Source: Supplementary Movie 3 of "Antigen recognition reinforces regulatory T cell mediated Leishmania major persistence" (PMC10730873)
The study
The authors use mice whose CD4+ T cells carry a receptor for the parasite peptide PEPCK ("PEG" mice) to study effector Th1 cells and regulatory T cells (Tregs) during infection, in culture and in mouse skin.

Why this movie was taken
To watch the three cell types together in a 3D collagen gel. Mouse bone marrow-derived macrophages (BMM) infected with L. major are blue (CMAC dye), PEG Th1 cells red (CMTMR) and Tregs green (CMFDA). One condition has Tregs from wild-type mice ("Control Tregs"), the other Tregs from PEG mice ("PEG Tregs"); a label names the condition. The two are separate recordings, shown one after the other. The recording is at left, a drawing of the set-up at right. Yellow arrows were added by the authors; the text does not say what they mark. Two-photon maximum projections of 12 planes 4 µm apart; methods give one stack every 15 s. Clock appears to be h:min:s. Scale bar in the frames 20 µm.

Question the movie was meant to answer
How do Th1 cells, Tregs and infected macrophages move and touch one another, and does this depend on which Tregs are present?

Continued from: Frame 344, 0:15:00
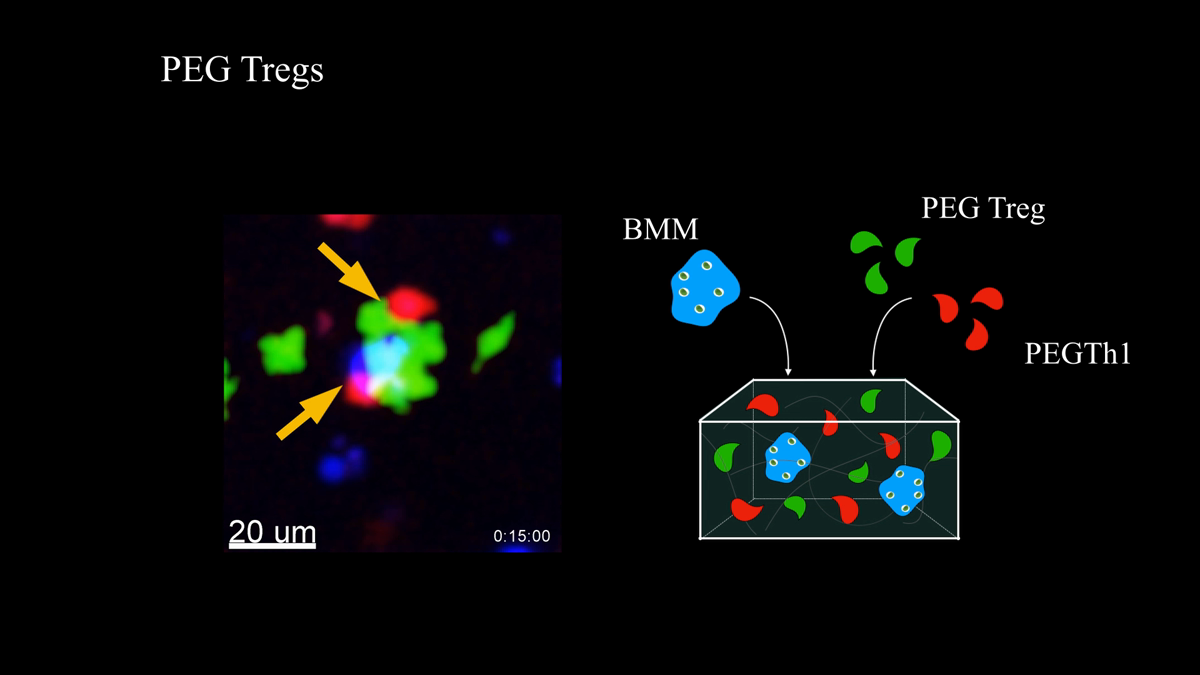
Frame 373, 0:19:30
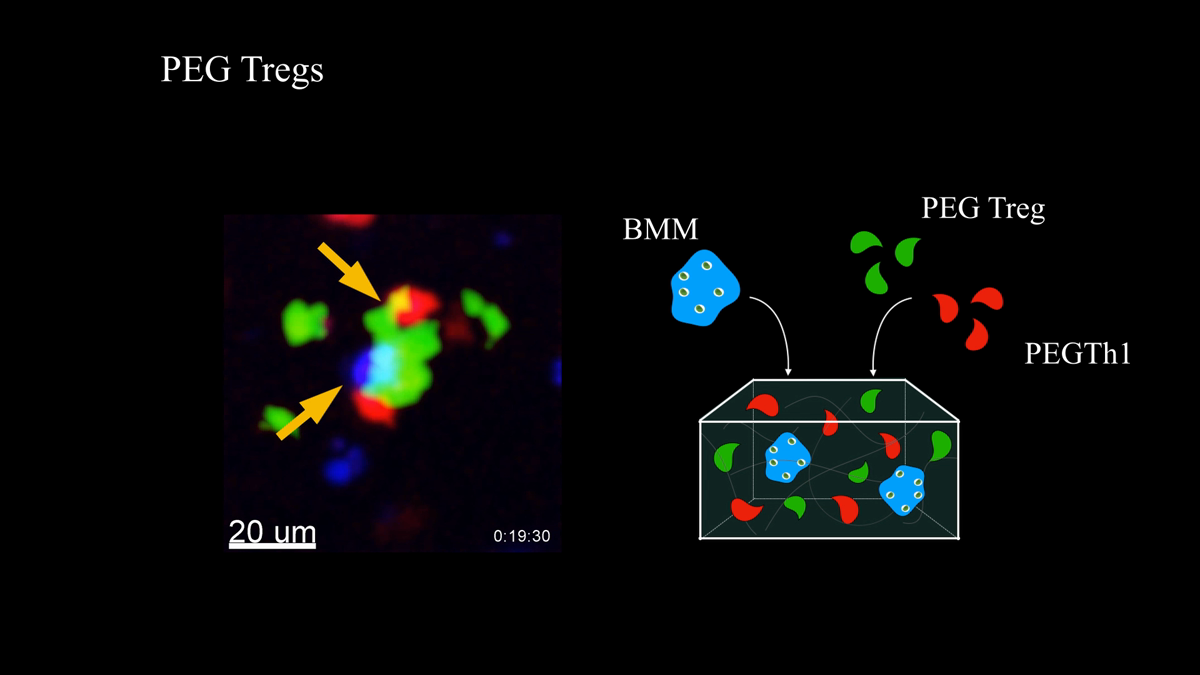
The round Th1 cell now touches Tregs rather than the macrophage, while the other Th1 cell keeps a dwindling hold. The macrophage's edge has drawn back to about 5 µm from the stationary round Th1 cell, with a Treg layer between, so adhesion to Tregs probably holds it there. Tregs could be limiting its access, but the macrophage's retreat could open this gap without them. The Treg beneath it flattens and extends a process outward by 17:45; by 19:30 Treg dye covers about 40% of the Th1 cell, so a Treg is probably climbing over or under it.

The other Th1 cell overlaps the macrophage broadly to about 17:45, draws out a point by 18:15, then slides to the cluster's end, with only a narrow edge on the macrophage at 19:30. It leaves a flank bare of Tregs apart from a thin, transient process, so its own crawling explains this at least as well as squeezing by Tregs.

The macrophage's footprint ends near 125 µm². A neighbouring macrophage's dye also dims, so fading or depth may exaggerate this late loss, though not the whole retreat. A newly arrived Treg crawls past without joining, so no replacement is needed to cover what remains. A faint Th1 signal appears beside the cluster, probably a cell entering the imaged depth.

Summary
Infected macrophages can show PEPCK on MHC class II to T cells that crawl through collagen and scan them. Productive recognition should prolong contact, whereas Tregs could limit it by occupying the surface or stripping costimulatory ligands.

With control Tregs (10:15–30:00), a Th1 cell and Tregs shared two adjoining macrophages. The Th1 cell touched one or the other in projection throughout: it crawled over the first, crossed to the second between about 16:45 and 19:15, and held one side of it from about 22:30, spreading broadly by 30:00. Control Tregs moved between the macrophages, then gathered and traded places on the first. Both macrophages kept their size.

With PEG Tregs (0:00–19:30), at least four Tregs already crowded one macrophage. Two left by 7:30 and 9:00, while the rest rearranged. The macrophage's dye footprint shrank from about 335 to 125 µm², and its edge withdrew from a round Th1 cell that hardly moved. Tregs entered this contact from 2:30; overlap ended by about 9:30, and by 18:15 about 5 µm separated Th1 cell and macrophage, with Tregs between. The other Th1 cell stayed on the macrophage, broadly until about 17:45 and by a narrow edge at 19:30.

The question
The movie answers this partly. Th1 cells and Tregs make moving contacts and can share a macrophage under both conditions (10:15 with control Tregs; 10:00 with PEG Tregs). No Treg is clearly seen to drive a Th1 cell off: one Th1–macrophage contact persists through each recording, and the authors caption the movie as Tregs not disrupting these contacts. PEG Tregs cover far more of their macrophage (about 70–90% in projection, against at most about 30%) and end up between it and one Th1 cell, but that gap opened as the macrophage drew back, so obstruction is only one explanation. Dependence on Treg type is not established: there is one field per condition, the cluster formed before recording, and local Treg numbers differ. Projection cannot confirm contact, and neither receptor signalling nor parasite killing is shown.

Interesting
First, the PEG-Treg-covered macrophage shrinks away from a stationary Th1 cell (5:00–19:30). Retraction, pulling by T cells or early cell damage could cause this; late dye fading and movement in depth contribute uncertainly. Confidence is fairly high for the retreating edge and low for the cause. Unprojected stacks with a macrophage membrane marker and a death dye, with and without T cells, would test this.

Second, the round Th1 cell stays in place as Tregs fill the space beside it (12:30–19:30). Treg adhesion could be holding it near antigen but without access. Confidence is moderate for the arrangement and low for the cause. Calcium reporters and LFA-1 blockade would help.

Third, control Tregs also gather on one macrophage (22:30–30:00) while its neighbour carries only the Th1 cell. Chemokines or self-peptide recognition could attract them, or it could be chance; confidence is low. Comparing arrivals with simulated random encounters, then blocking chemokine receptors or using MHC class II-deficient macrophages, would help.

